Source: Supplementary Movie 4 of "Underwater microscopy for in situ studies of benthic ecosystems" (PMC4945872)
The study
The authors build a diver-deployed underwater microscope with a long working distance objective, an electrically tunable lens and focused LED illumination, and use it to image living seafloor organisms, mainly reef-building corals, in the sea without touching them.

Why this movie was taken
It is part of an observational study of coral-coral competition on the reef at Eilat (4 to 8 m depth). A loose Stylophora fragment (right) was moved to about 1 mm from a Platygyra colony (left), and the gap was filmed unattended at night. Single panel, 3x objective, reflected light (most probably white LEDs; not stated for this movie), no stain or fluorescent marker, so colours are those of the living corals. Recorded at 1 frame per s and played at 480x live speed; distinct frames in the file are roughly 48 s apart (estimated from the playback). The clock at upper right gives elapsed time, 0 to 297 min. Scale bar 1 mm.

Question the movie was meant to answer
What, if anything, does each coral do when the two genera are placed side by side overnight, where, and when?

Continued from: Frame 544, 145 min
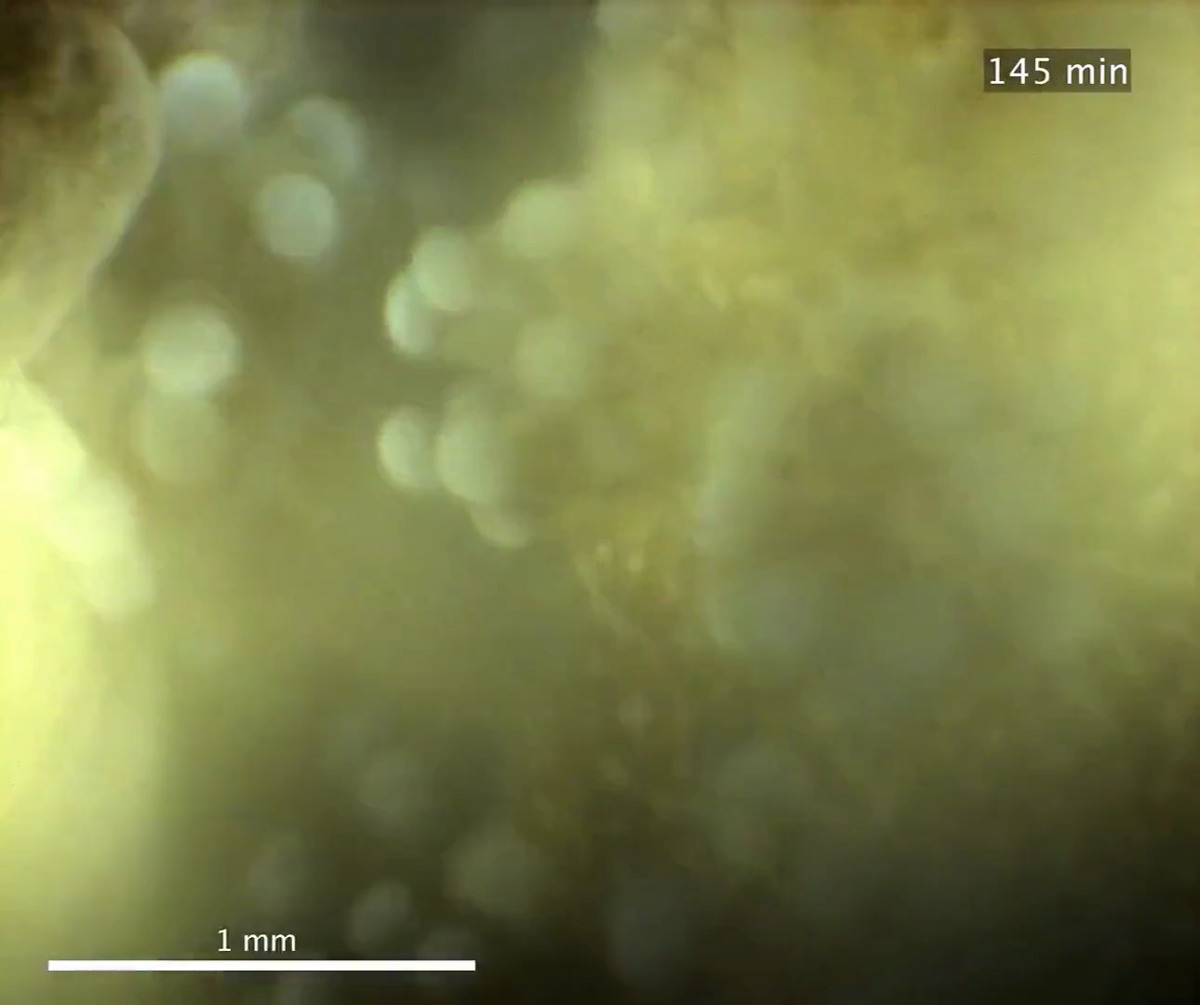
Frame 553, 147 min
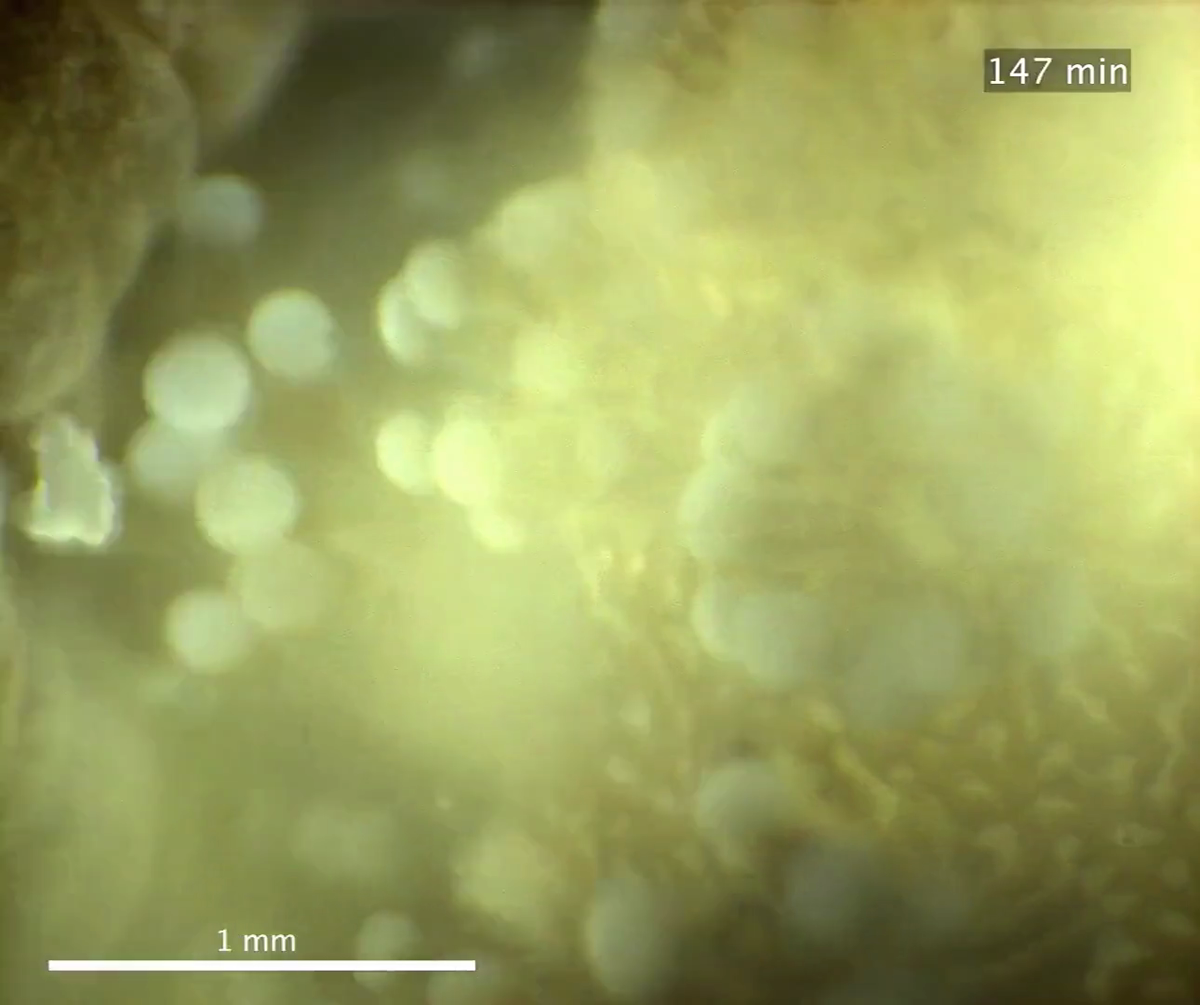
Platygyra's retreat has partly reversed. Its upper lobe swells back toward the gap by roughly 0.1 mm, probably as fluid re-enters relaxed tissue, and what is probably the same attached particle moves with the margin. The edge crown of Stylophora hardly shifts, so this is local tissue movement.

The tentacle tips beside Platygyra do the opposite. At 146 min two lie along its lower margin, one flattened into a crescent as if pressed against tissue; by 147 min the cluster has moved up to a quarter of a millimetre back toward Stylophora. Touch followed by recoil is likely, though prey-searching movements could look similar. One tip briefly seems joined to Platygyra's upper lobe. It has the smooth, round head of Stylophora's tentacles, whereas Platygyra's, in a companion movie of this study, are translucent cylinders covered in bumps, so it is probably a Stylophora tentacle clinging to or overlapping the lobe.

As the glare shifts onto Stylophora, its lower pigmented coenosarc reappears without obvious damage, which supports altered lighting over bleaching. No digestive filaments are identifiable.

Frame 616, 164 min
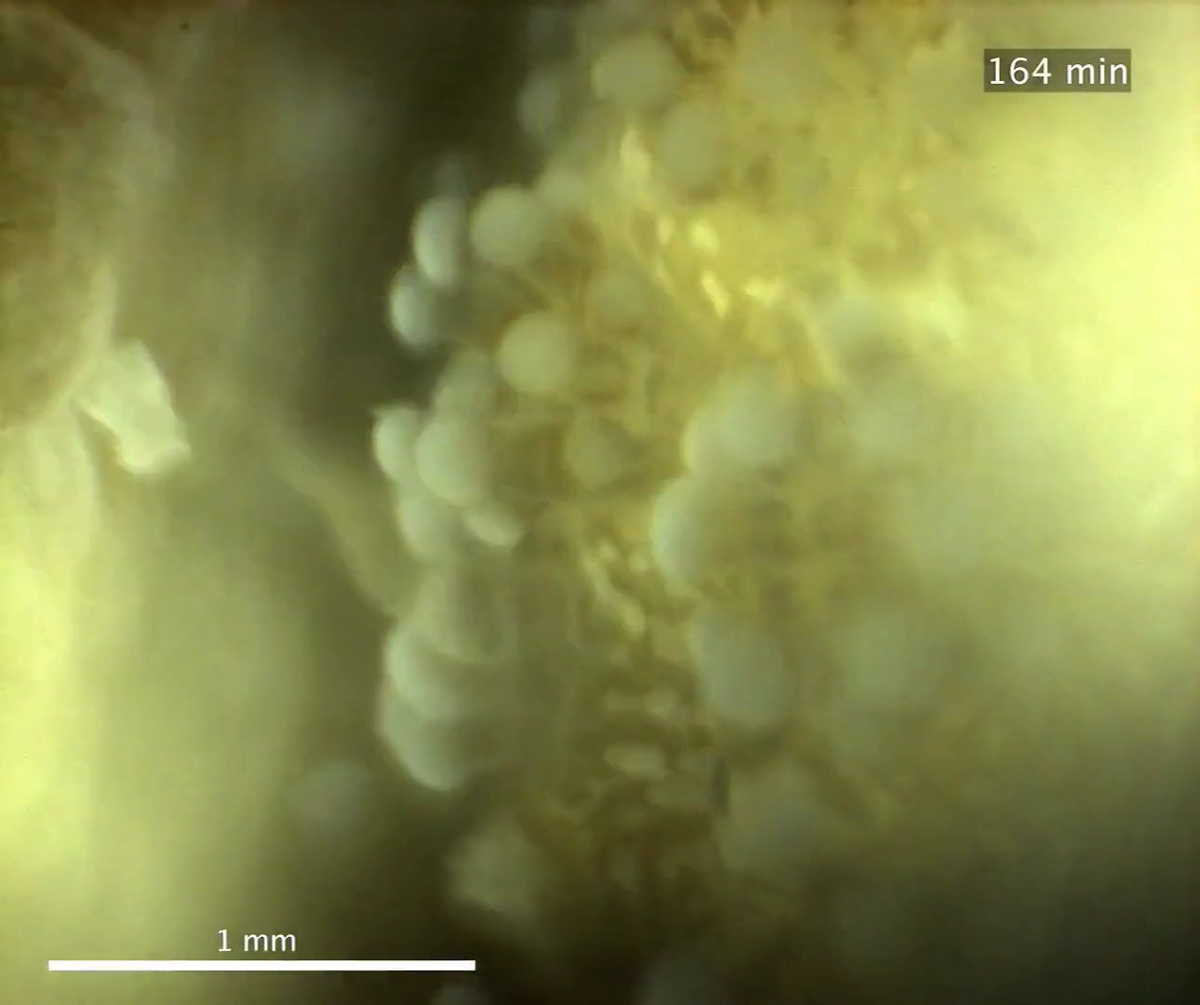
Stylophora's marginal polyp sweeps its tentacles widely through the gap, then pulls back. Its tips reach along Platygyra's upper margin at 150 to 153 min, draw toward their own colony at 156 min, and probably swing to the lower gap at 157 to 159 min. They line Platygyra's margin again by 161 min, stand in mid-gap at 163 min, and by 164 min probably the same tips are bunched against Stylophora's edge. This cycle supports assigning most of them to Stylophora. The final withdrawal is fast and local, since the neighbouring edge crown and inner polyps stay open, so longitudinal muscles of that polyp probably shortened it.

From 163 min, as the polyp contracts, a smooth pale strand slants from the gap to the bunched tentacles, roughly 0.4 mm long and 0.08 mm thick at 164 min. It is the first plausible candidate for a Platygyra digestive filament: its far end fades beside Platygyra's particle, although no exit point shows. A stretched tentacle or mucus could look the same. A sting from it could explain the sudden withdrawal, but none is visible.

At 156 min pale material briefly nearly bridged Platygyra's particle and the tips, possibly mucus. Platygyra's margin has re-advanced slightly with its particle. Stylophora's pigmented coenosarc shows no obvious damage.

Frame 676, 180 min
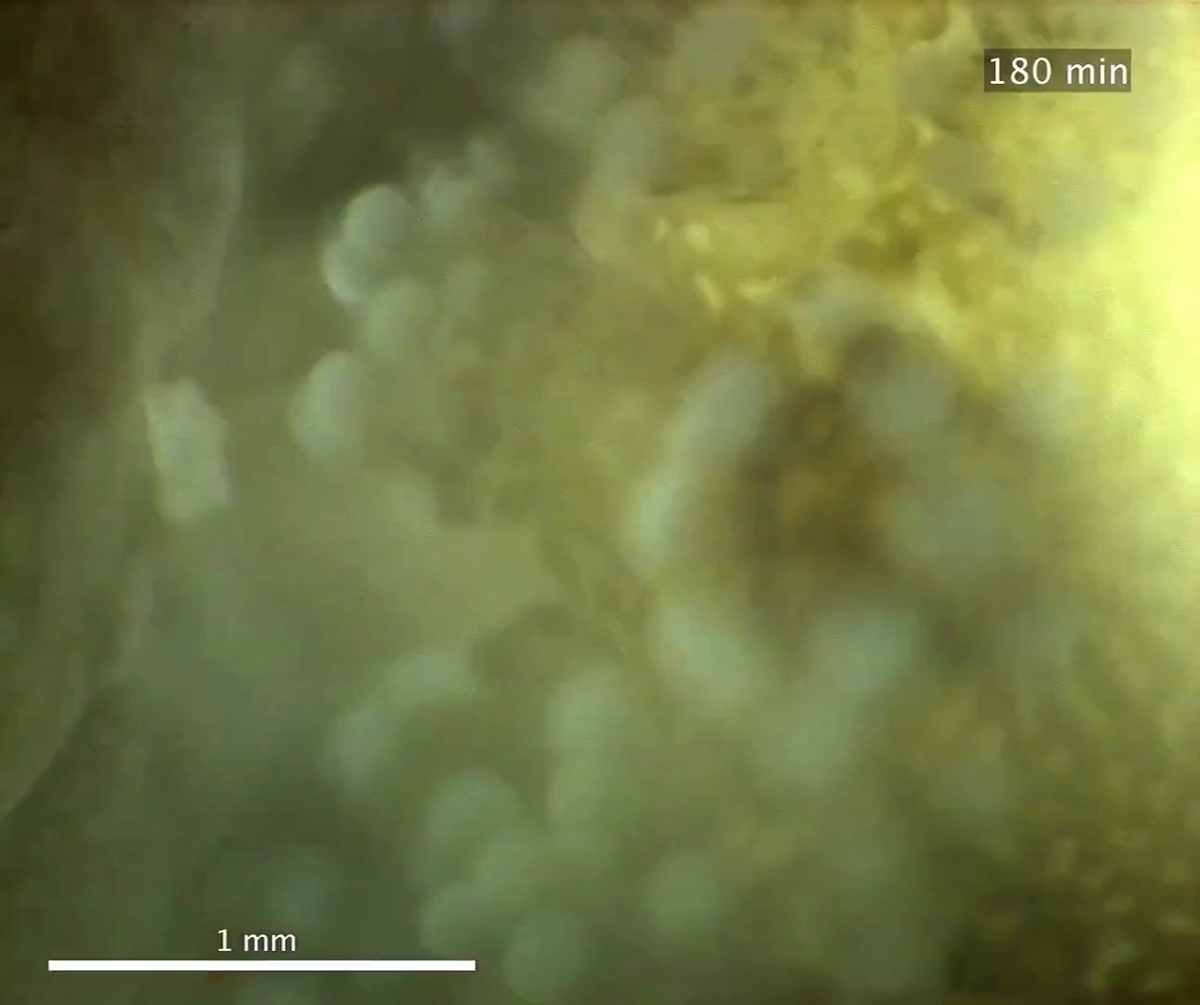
A pale, translucent band spans the gap, while Stylophora's edge polyps reopen. From about 166 to 178 min it runs from beside Platygyra's attached particle to the bunched marginal tentacles, broadening from the earlier strand into a flat, faintly streaked sheet. It keeps the same two anchorages for over ten minutes, unlike the loose debris seen before. A digestive filament with its thin mesentery, pushed out by Platygyra, would look like this and is a strong candidate; mucus stretched between the colonies remains possible. At 179 to 180 min haze blurs it, so whether it broke or was withdrawn is unclear.

Upper tentacle tips reach toward Platygyra by 172 min, while the lower bunch stays pressed into a smooth strip, probably contracted and perhaps held by the band. Between 178 and 180 min the strip gives way to rounded tips, and a fuller cluster stands below it, as muscles probably relax and tentacles refill. The inner polyp's ring widens around a brown centre, probably its oral disc, so opening again extends beyond the border.

Platygyra's particle moves about 0.1 mm into the gap, probably carried by re-inflating tissue. Neither coral shows clear tissue damage, although haze hides much of the border.

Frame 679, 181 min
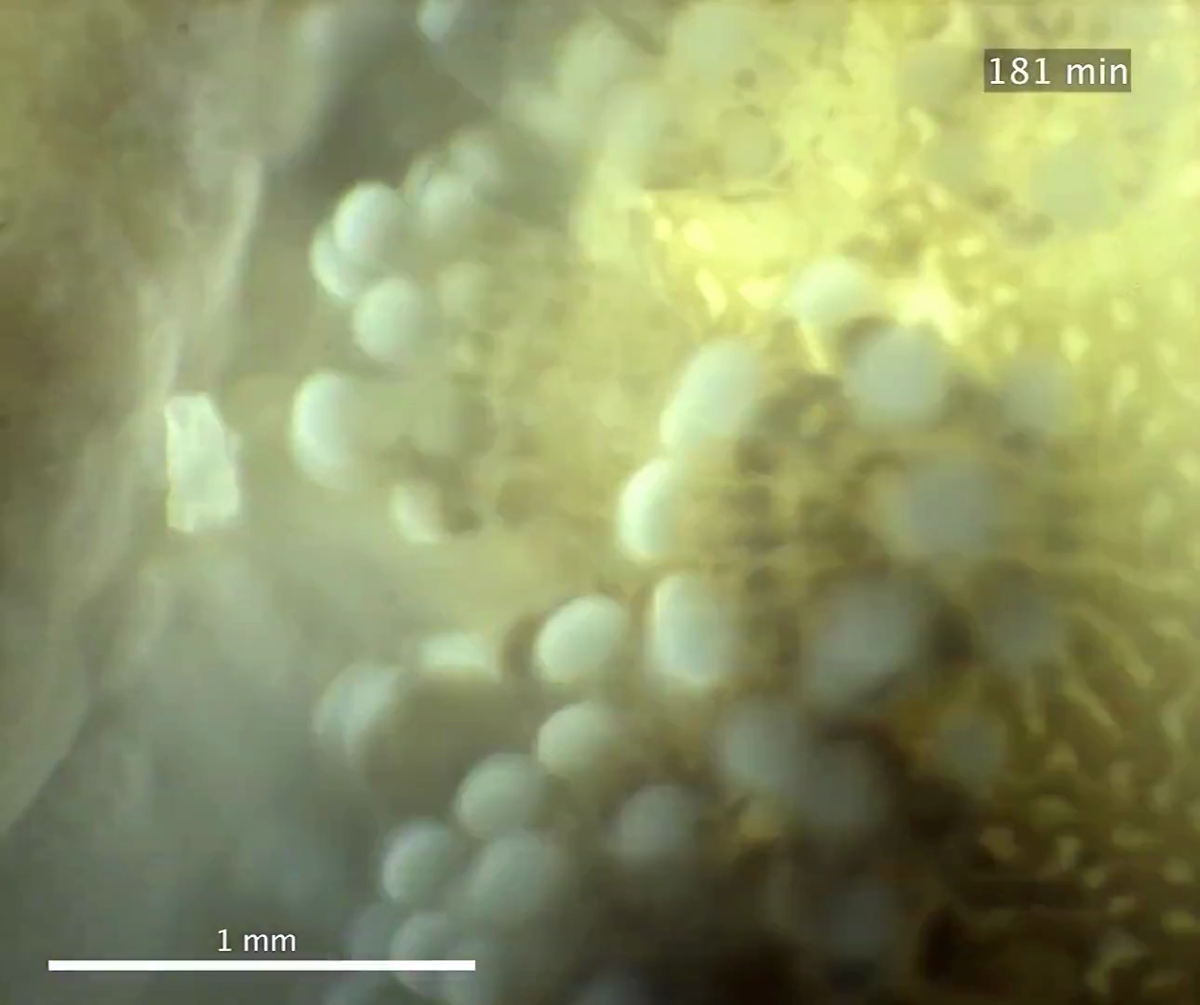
Stylophora keeps its polyps expanded, and the edge crown bends along the border. Its tentacle tips shift together by roughly 0.15 mm toward the upper tentacle group, while that group and the inner polyp's ring barely move. The polyp's own muscles, bending a fluid-filled column, are therefore likelier than colony drift. Platygyra's particle edges only slightly farther into the gap, so its tissue is nearly still.

The view clears everywhere at once, so the earlier haze was probably in the water or optics. Pale rounded tips near Platygyra now sit on translucent shafts leading back toward Stylophora, strengthening their assignment to that coral. No sharp-edged strand is visible where the band spanned the gap, only a faint pale veil toward the polyp's base. Platygyra may have drawn a filament back, or mucus may have dispersed; a thin sheet could also persist out of focus.

The inner polyp's brown centre now resolves as mottled tissue, so my oral-disc identification is less secure. The pigmented coenosarc beyond it looks continuous, without obvious lesions.

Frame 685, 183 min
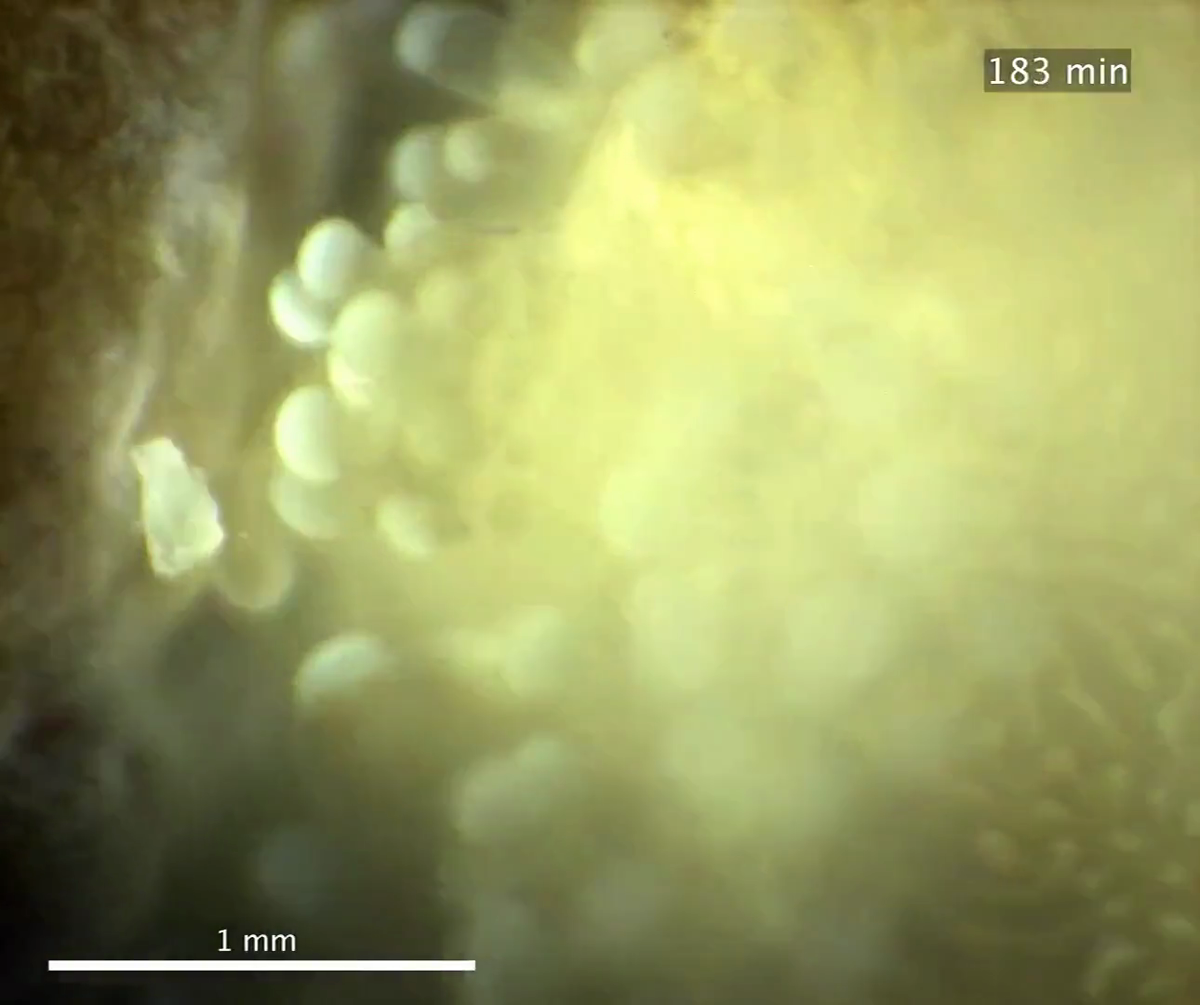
Stylophora keeps probing and Platygyra pulls back, now within a minute or so. Stylophora's upper tentacle tips close in together by roughly 0.1 mm, and another tip becomes visible low in the group, until they line the gap beside Platygyra's margin. Bending or lengthening of that polyp is likely, since the inner polyp's tips, faint through the haze, hold their places.

Platygyra's particle first creeps toward the tentacles by about 0.06 mm. Then, between neighbouring frames, it jumps back and along the border by about 0.1 mm, and the smooth edge of the lower lobe is lost from view. The upper margin moves little, so a local muscle contraction is likelier than colony drift. Touch or stinging could have triggered it, but neither is resolved.

After the jump, a translucent, round-ended structure with a bright rim, roughly 0.2 mm wide, stands beside the particle. It is most likely a digestive filament or fold coming out of Platygyra: in a companion movie of this study, Platygyra's filaments also end in smooth, rounded tips. An out-of-focus Stylophora tip is less likely but possible. Bright haze hides Stylophora's coenosarc, so tissue damage cannot be judged.

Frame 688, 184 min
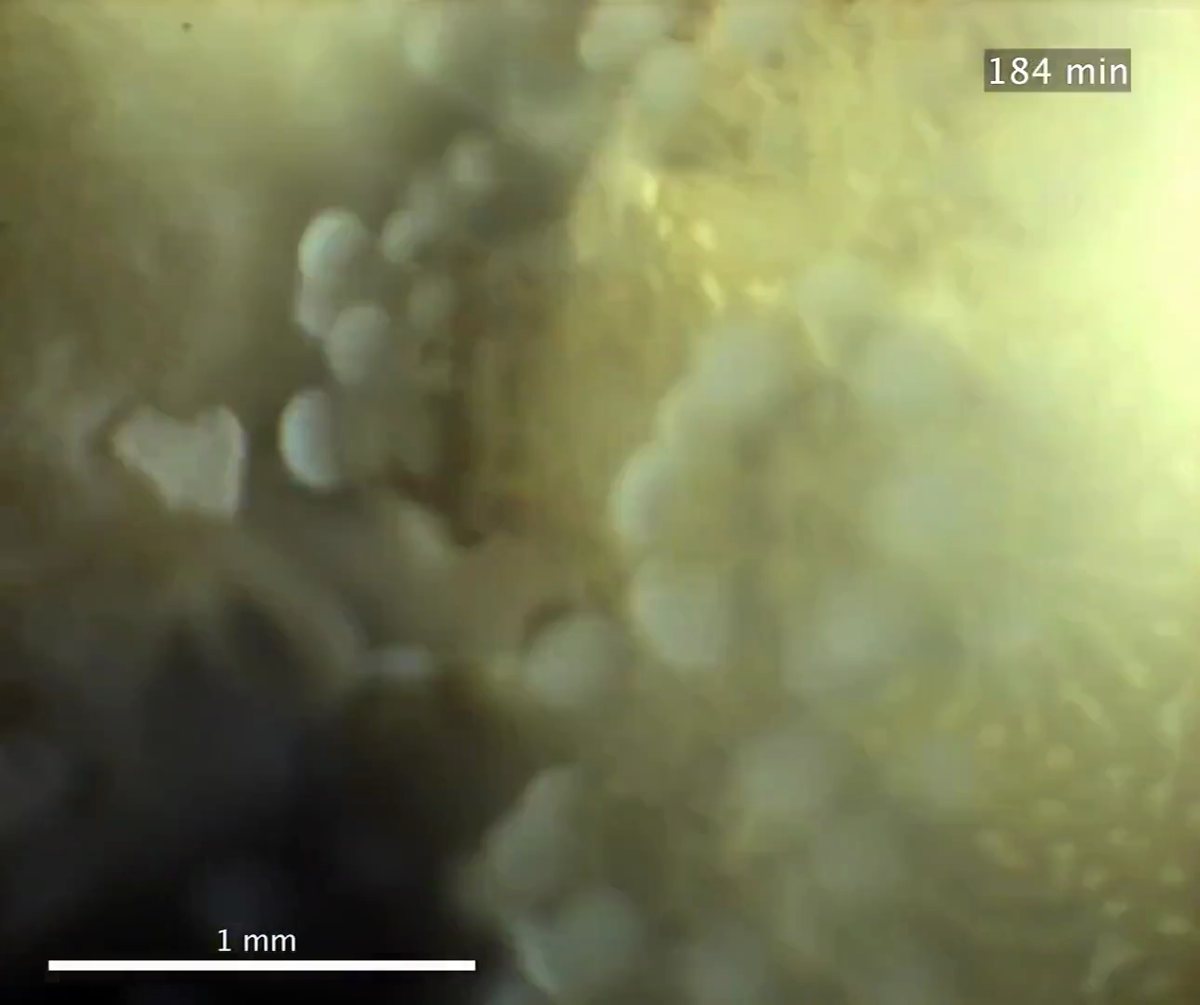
Platygyra now seems to push a digestive filament or fold across the gap. The translucent, round-ended structure beside its particle first lengthens into an oval, then becomes a band slanting toward Stylophora, its far end advancing by roughly a quarter of a millimetre in under two minutes. Fluid forced into relaxed tissue, or muscle and cilia driving a cord out of the body, could extend it that fast. This makes an out-of-focus Stylophora tip unlikely, and the band seen earlier across the gap could also have been Platygyra tissue rather than mucus. The oval is about 0.2 mm wide, compatible with a thick filament, though haze over Platygyra blurs its base and hides where it leaves the body.

The particle turns and shifts about 0.1 mm along the border in the last step, probably because the tissue beneath it is deforming.

Where the band ends, Stylophora's lowest tentacle tip moves back about 0.1 mm and looks smaller, and two tips above it are lost from view. A touch-triggered contraction is possible, but contact and stinging remain unresolved. The inner polyps stay open, so any response is local.

